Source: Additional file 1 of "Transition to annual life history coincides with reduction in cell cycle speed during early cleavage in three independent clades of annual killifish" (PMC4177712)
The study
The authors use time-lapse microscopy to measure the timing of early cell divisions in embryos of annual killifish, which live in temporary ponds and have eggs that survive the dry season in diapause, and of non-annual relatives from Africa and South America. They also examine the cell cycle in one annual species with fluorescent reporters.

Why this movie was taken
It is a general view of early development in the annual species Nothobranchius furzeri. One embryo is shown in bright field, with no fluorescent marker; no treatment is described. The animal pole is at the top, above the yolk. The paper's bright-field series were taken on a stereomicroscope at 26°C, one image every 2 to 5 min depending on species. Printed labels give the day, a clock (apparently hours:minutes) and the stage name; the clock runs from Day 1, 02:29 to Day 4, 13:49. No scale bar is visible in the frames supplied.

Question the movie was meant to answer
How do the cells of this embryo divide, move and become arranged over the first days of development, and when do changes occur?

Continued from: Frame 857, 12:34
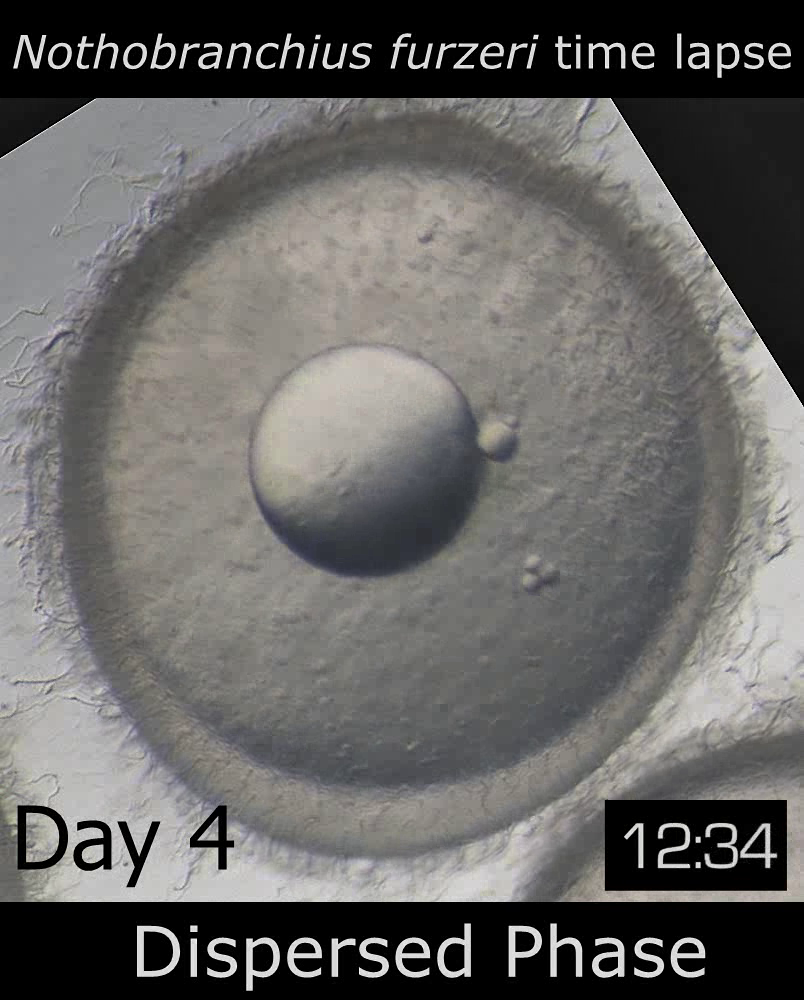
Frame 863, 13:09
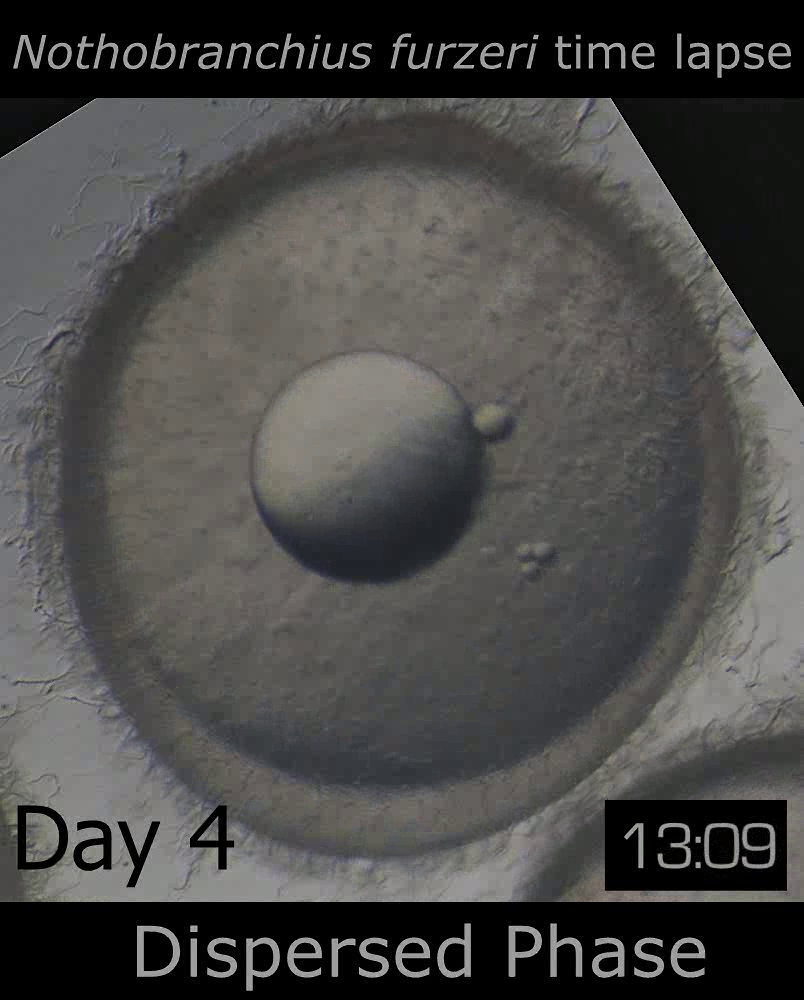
The embryo stays in the dispersed phase, with no aggregate or axis forming over these 35 minutes. Fine bumps, probably single deep cells, still cover the yolk. The two followed over the face of the largest lipid droplet stay close together until about 12:59, with no clear further approach or aggregation; after that the movie's fade makes them too faint to match. The earlier evidence of crawling therefore stands but is not extended here.

The yolk cell keeps stirring its lipid. The medium droplet slides along the rim of the largest one toward the animal pole, and the three-droplet cluster drifts the same way and turns slightly, while the largest droplet shifts a little vegetally. These opposed movements again fit gentle cytoplasmic flow or cortical contraction better than rigid rolling. The medium droplet has now touched the largest for over an hour without fusing, so a cytoplasmic film probably still separates their monolayers and may let the droplet slide.

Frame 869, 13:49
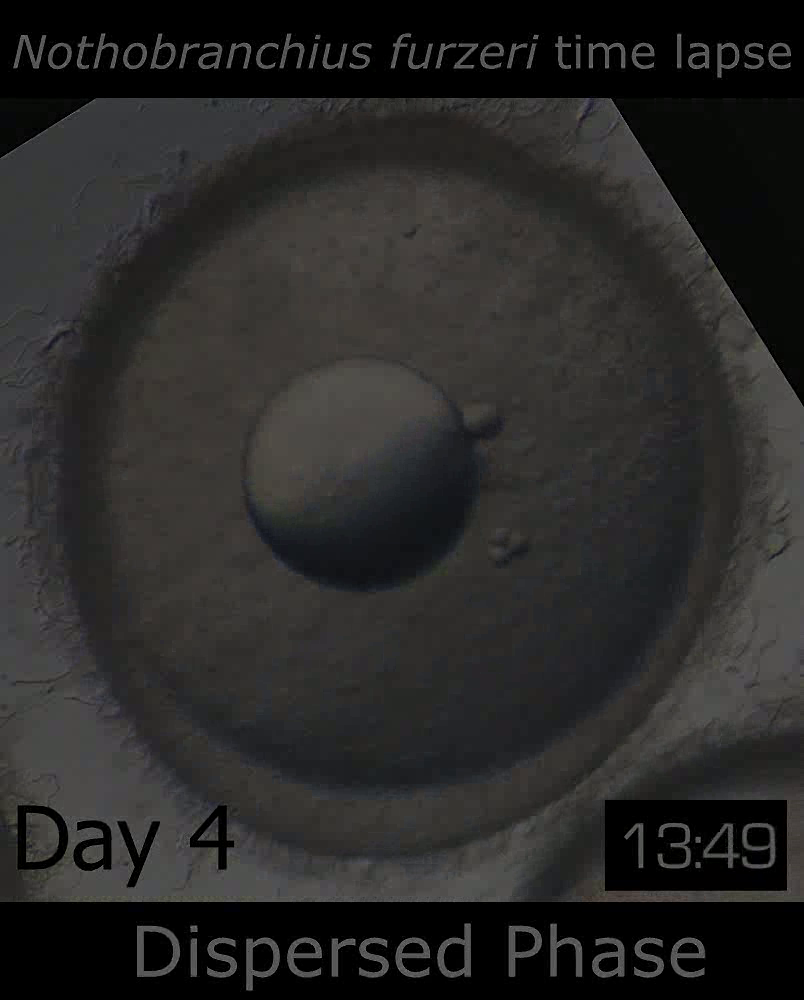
The embryo ends the recording still in the dispersed phase, with deep cells probably scattered singly as fine bumps over the yolk and no aggregate or axis. The movie's fade now hides most of them, so neither cell movement nor division can be judged. Development may simply not have reached reaggregation, and entry into diapause I remains untested.

The yolk cell continues gathering its lipid. The small three-droplet cluster travels toward the largest droplet, roughly halving the gap, without its droplets fusing. The largest drifts slightly vegetally and sideways; the medium one stays against it and slides a little farther along its rim toward the animal pole, unfused after about two hours of contact. The dark patch, if it is the same one, moves sideways in the same direction as the droplets, so some rolling is more plausible here than before. The cluster's much larger movement still suggests that buoyancy or cytoplasmic flow also contributes.

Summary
The embryo converts one cell on a large yolk into a thin covering of scattered cells. At Day 1 02:29 it was probably one cell; by 03:24 cleavage had made two blastomeres, leaving the yolk whole. Rounds of division about 1.8 hours apart, without obvious growth, produced a compact blastoderm, finely granular by 18:35. From 12:09 to 14:09 the movie repeats the images of 10:00 to 12:00, so later clock times probably run about two hours ahead of the embryo. The cap flattened from about 20:09, probably through closer adhesion to the yolk. Epiboly was labelled from about Day 2 04:00, with a margin visible from 09:09 to 10:59. Labels turned to 50% near Day 2 19:25 and 75% near Day 3 03:45. A corner in the yolk flank, probably the margin, neared the vegetal pole by 15:49 and was gone by 17:24, when the label was changing to 100%. In other teleosts, the yolk syncytial layer pulls the enveloping layer vegetally. Rounded cells, probably deep cells, spread apart, moved individually and stayed scattered to Day 4 13:49, without a visible axis. Meanwhile, yolk lipid droplets coalesced.

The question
The movie answers much of it. It orders the arrangements: one cell (Day 1 02:29), a granular blastoderm (18:35), a spreading cap (Day 2 09:09), widely spaced cells (Day 3 10:24) and a dispersed phase lasting to the end (Day 4 13:49, too faded to judge individual cells). First cleavage falls between 02:59 and 03:24. The study's comparison movie of this embryo labels 4, 8, 16 and 32 cells near 05:10, 07:00, 08:45 and 10:40, so early cycles take almost 2 hours, as reported elsewhere (PMC6842169). Later cycle lengths, loss of synchrony and midblastula slowing cannot be read here because cells overlap and images repeat. Individual movement is clear during epiboly: half of the trackable bumps near Day 2 13:25–14:00, and nearly half near Day 3 06:00–06:35, shift relative to neighbours in many directions, unlike bare yolk. Some still move in the dispersed phase. Passive spreading alone does not explain this. Full paths, reaggregation and diapause I are not shown.

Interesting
1. Lipid droplets coalesced after long contact, and the sizes match. At Day 2 12:49 the largest widened by 6%, as volume predicts; near 22:00 and 22:50 it absorbed two more and widened by 3%, again as predicted. Yet a medium droplet on Day 4 met it and left. Film drainage may limit the rate. Fusion: fairly sure; mechanism: a guess. Test with a lipid dye and fast confocal imaging, measuring contact times and volumes.

2. The yolk surface under the blastoderm rose slightly near 06:24, 08:24, 10:00 and 11:49 on Day 1, at about the interval of the labelled divisions, and puckered at some rises. Cortical contraction may follow the cell cycle. Moderately sure of the rhythm, less of the cause. Test with labelled nuclei and yolk cortical actin, asking whether each rise precedes a division and stops when the cycle is blocked.

3. The blastoderm alternated between lobes (near 09:34 and 11:00) and finer bumps (near 10:00 and 11:25) on Day 1, perhaps from nearly synchronous division. The apparent change at 12:09 is only the repeated footage. Moderate to low confidence, because focus could contribute. Test with labelled nuclei and membranes under light-sheet imaging, asking whether relief follows mitosis.

